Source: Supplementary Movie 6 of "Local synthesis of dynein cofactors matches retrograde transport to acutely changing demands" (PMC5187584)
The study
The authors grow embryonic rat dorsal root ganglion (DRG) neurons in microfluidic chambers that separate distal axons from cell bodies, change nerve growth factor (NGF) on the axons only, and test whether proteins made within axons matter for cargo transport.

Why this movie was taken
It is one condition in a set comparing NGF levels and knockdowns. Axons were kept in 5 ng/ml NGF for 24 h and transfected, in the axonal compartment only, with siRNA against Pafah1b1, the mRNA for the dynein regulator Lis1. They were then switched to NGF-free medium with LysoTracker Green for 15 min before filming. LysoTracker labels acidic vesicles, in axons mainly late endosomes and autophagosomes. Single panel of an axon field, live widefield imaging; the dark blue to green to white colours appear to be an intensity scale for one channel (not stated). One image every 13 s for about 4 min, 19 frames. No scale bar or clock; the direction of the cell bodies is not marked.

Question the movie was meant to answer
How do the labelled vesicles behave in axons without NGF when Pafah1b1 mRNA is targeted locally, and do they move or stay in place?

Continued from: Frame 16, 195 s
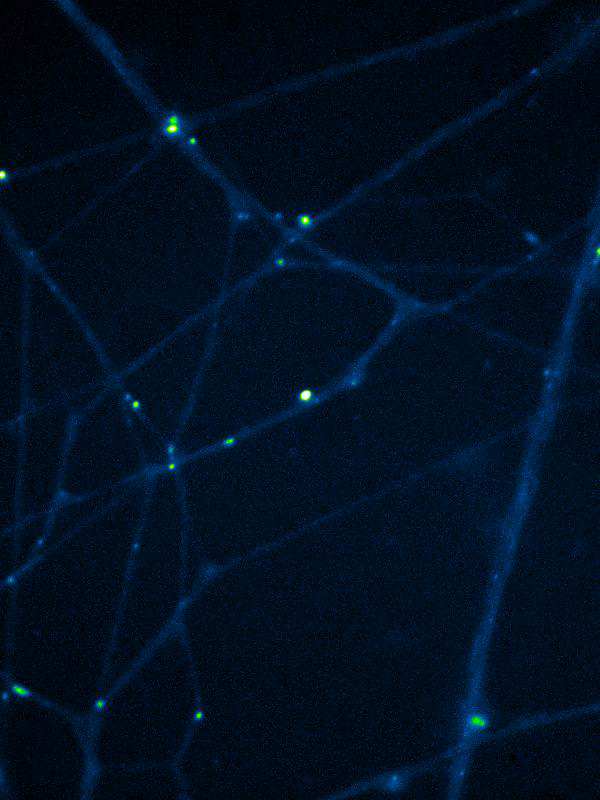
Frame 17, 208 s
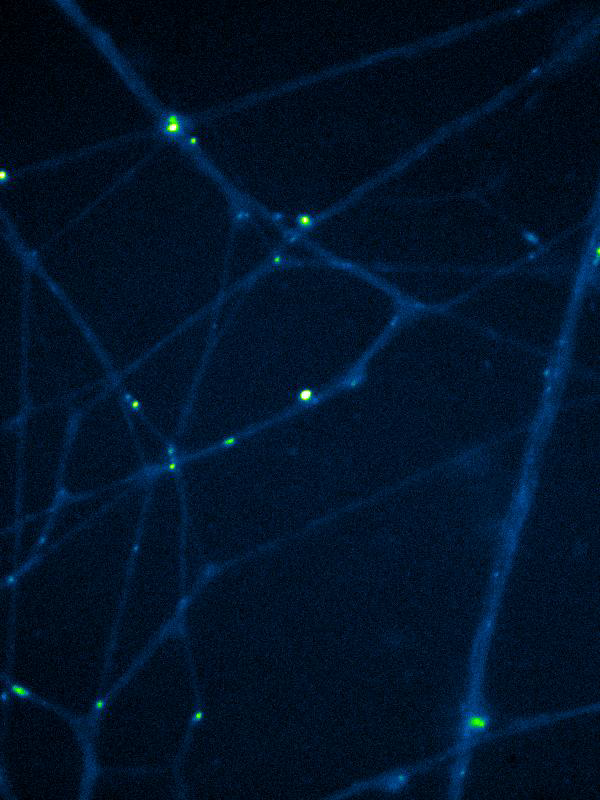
The strongly acidic organelles stay confined to their sites, and even the most mobile of the bright ones is wandering rather than travelling. The vesicle just below the upper-right junction slid another half diameter or so in the same direction as last time, toward the axon crossing. Two small steps could reflect a weak motor pull, but its earlier reversals make loose tethering or opposing motors at least as likely. The touching pair in the upper-left cluster drew together again, continuing its back-and-forth jostling, while the large vesicle on the middle axon and the elongated one behind it held still.

In the thick fascicle, a faint punctum became distinct above two others that did not move. It may have arrived by transport or simply come into focus. A weak spot in the swelling on the lowest axon also lies about one diameter nearer the fascicle. Any transport that survives thus still appears limited to weakly labelled cargo, compatible with scarce Lis1 but not proof of it.

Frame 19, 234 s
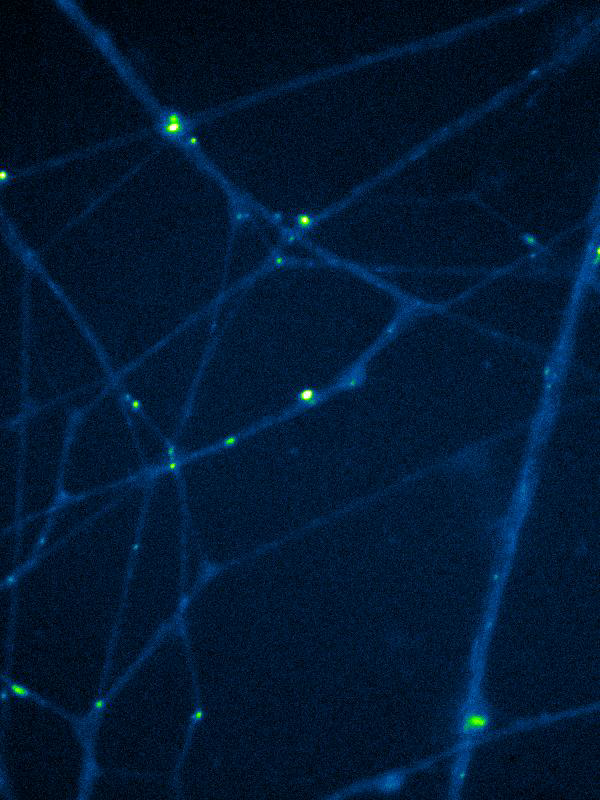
The strongly acidic organelles end the movie where they began: over nearly four minutes, none of the bright ones that can be followed has made a sustained run. The large vesicle on the middle axon, the elongated one behind it and the pair below the left crossing again held still. The vesicle just below the upper-right junction slipped slightly back along its thin axon and lies close to where it was at 0 s, so its shifts amount to wandering on a tether or between opposing motors.

Faint cargo ends differently. The punctum between the right-hand junction and the middle-axon swelling crept about two more of its widths toward the swelling and has now left the junction well behind. The one on the thin axon has almost reached the vesicle beside the fascicle. The faint punctum that became distinct in the thick fascicle at 208 s is weaker but still visible, one to two widths from its site toward the parked vesicles, so it did not simply vanish; how it arrived remains unknown.

The axons remain continuous, so the stall does not require visible degeneration. Poor dynein engagement after local Lis1 knockdown is a plausible cause, but only control movies can test it, and 13 s sampling could miss fast, dim cargo.

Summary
Sensory axons depend on motors running along microtubules to exchange acidic organelles with the soma. Dynein carries late endosomes and autophagosomes home, and Lis1 helps it start moving. Here the axonal Lis1 mRNA was targeted and NGF removed. From 0 s the axons were continuous, with about two dozen strongly acidic organelles, often at crossings. Through 234 s, none of the bright ones that could be followed made a sustained run. Instead they rocked, slipped back or jostled: the pair below the left crossing at 26–39 s, the touching upper-left pair, which overlapped at 182 s and separated again at 195 s, and the vesicle below the upper-right junction, which slid from about 130 s and was back near its starting site by 208 s.

Weakly labelled cargo behaved differently. In the thick fascicle one faint punctum travelled some 35 of its own widths between 0 and 91 s, pausing at 26–39 s, then parked. Another moved the opposite way from 0 to 39 s and parked below a brighter vesicle. A punctum on the thin axon leading toward the fascicle crept one way throughout, about 15 widths in all. One on the uppermost right-hand axon advanced in steps with a reversal at 104 s and parked from 130 s. The axons never fragmented; two near the lower-left branch point drew together, carrying a bright vesicle sideways.

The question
Most strongly labelled vesicles stay in place. Comparing 0, 65, 130, 169 and 234 s shows this best, for example in the large vesicle on the middle axon, the elongated one behind it and the upper-left pair. Movement is not abolished, since several faint puncta ran or crept, in opposite directions within one bundle.

In the companion movies, bright vesicles were still within about one diameter after 52 s in roughly 96% of cases here, against 86% after NGF withdrawal without knockdown and 88% at 5 ng/ml NGF. That points toward a stall, but emetine-treated axons reached 93%, each is a single field, and the supplied movies include no control siRNA. Other work supports the idea: knocking down LIS1 disrupted retrograde transport of LysoTracker-labelled organelles in adult rat sensory axons (PMC9025594). This movie alone cannot say whether loss of locally made Lis1 causes the stall. Without the soma's direction, the remaining movements cannot be called retrograde, and 13 s sampling could miss fast runs.

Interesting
Small, dim organelles move while bright ones stall. The fascicle puncta ran too far, and in opposite directions, for stretch or flow, so motors probably still work on them. The slow puncta on the thin axon and between the right-hand junction and the middle-axon swelling kept one net direction; weak motors or slow axonal flow could explain these. I am confident of the movement, not its cause. Faster imaging with fixed marks on the axon and dynein or kinesin inhibition would test this.

Several organelles lost most of their displayed signal between 0 and 234 s, including two near the upper junction and the one on the side branch, although the axons dimmed far less. The middle-axon vesicle stayed bright. Some may be losing acidity, but bleaching or focus is at least as likely. A ratiometric pH reporter at low exposure would separate these.

Stalled organelles often sit at crossings and swellings. Microtubule gaps or crowding might trap them, or overlapping axons may simply concentrate cargo. My confidence is low. Co-imaging microtubules and mapping stops in many axons, with and without knockdown, would test it.

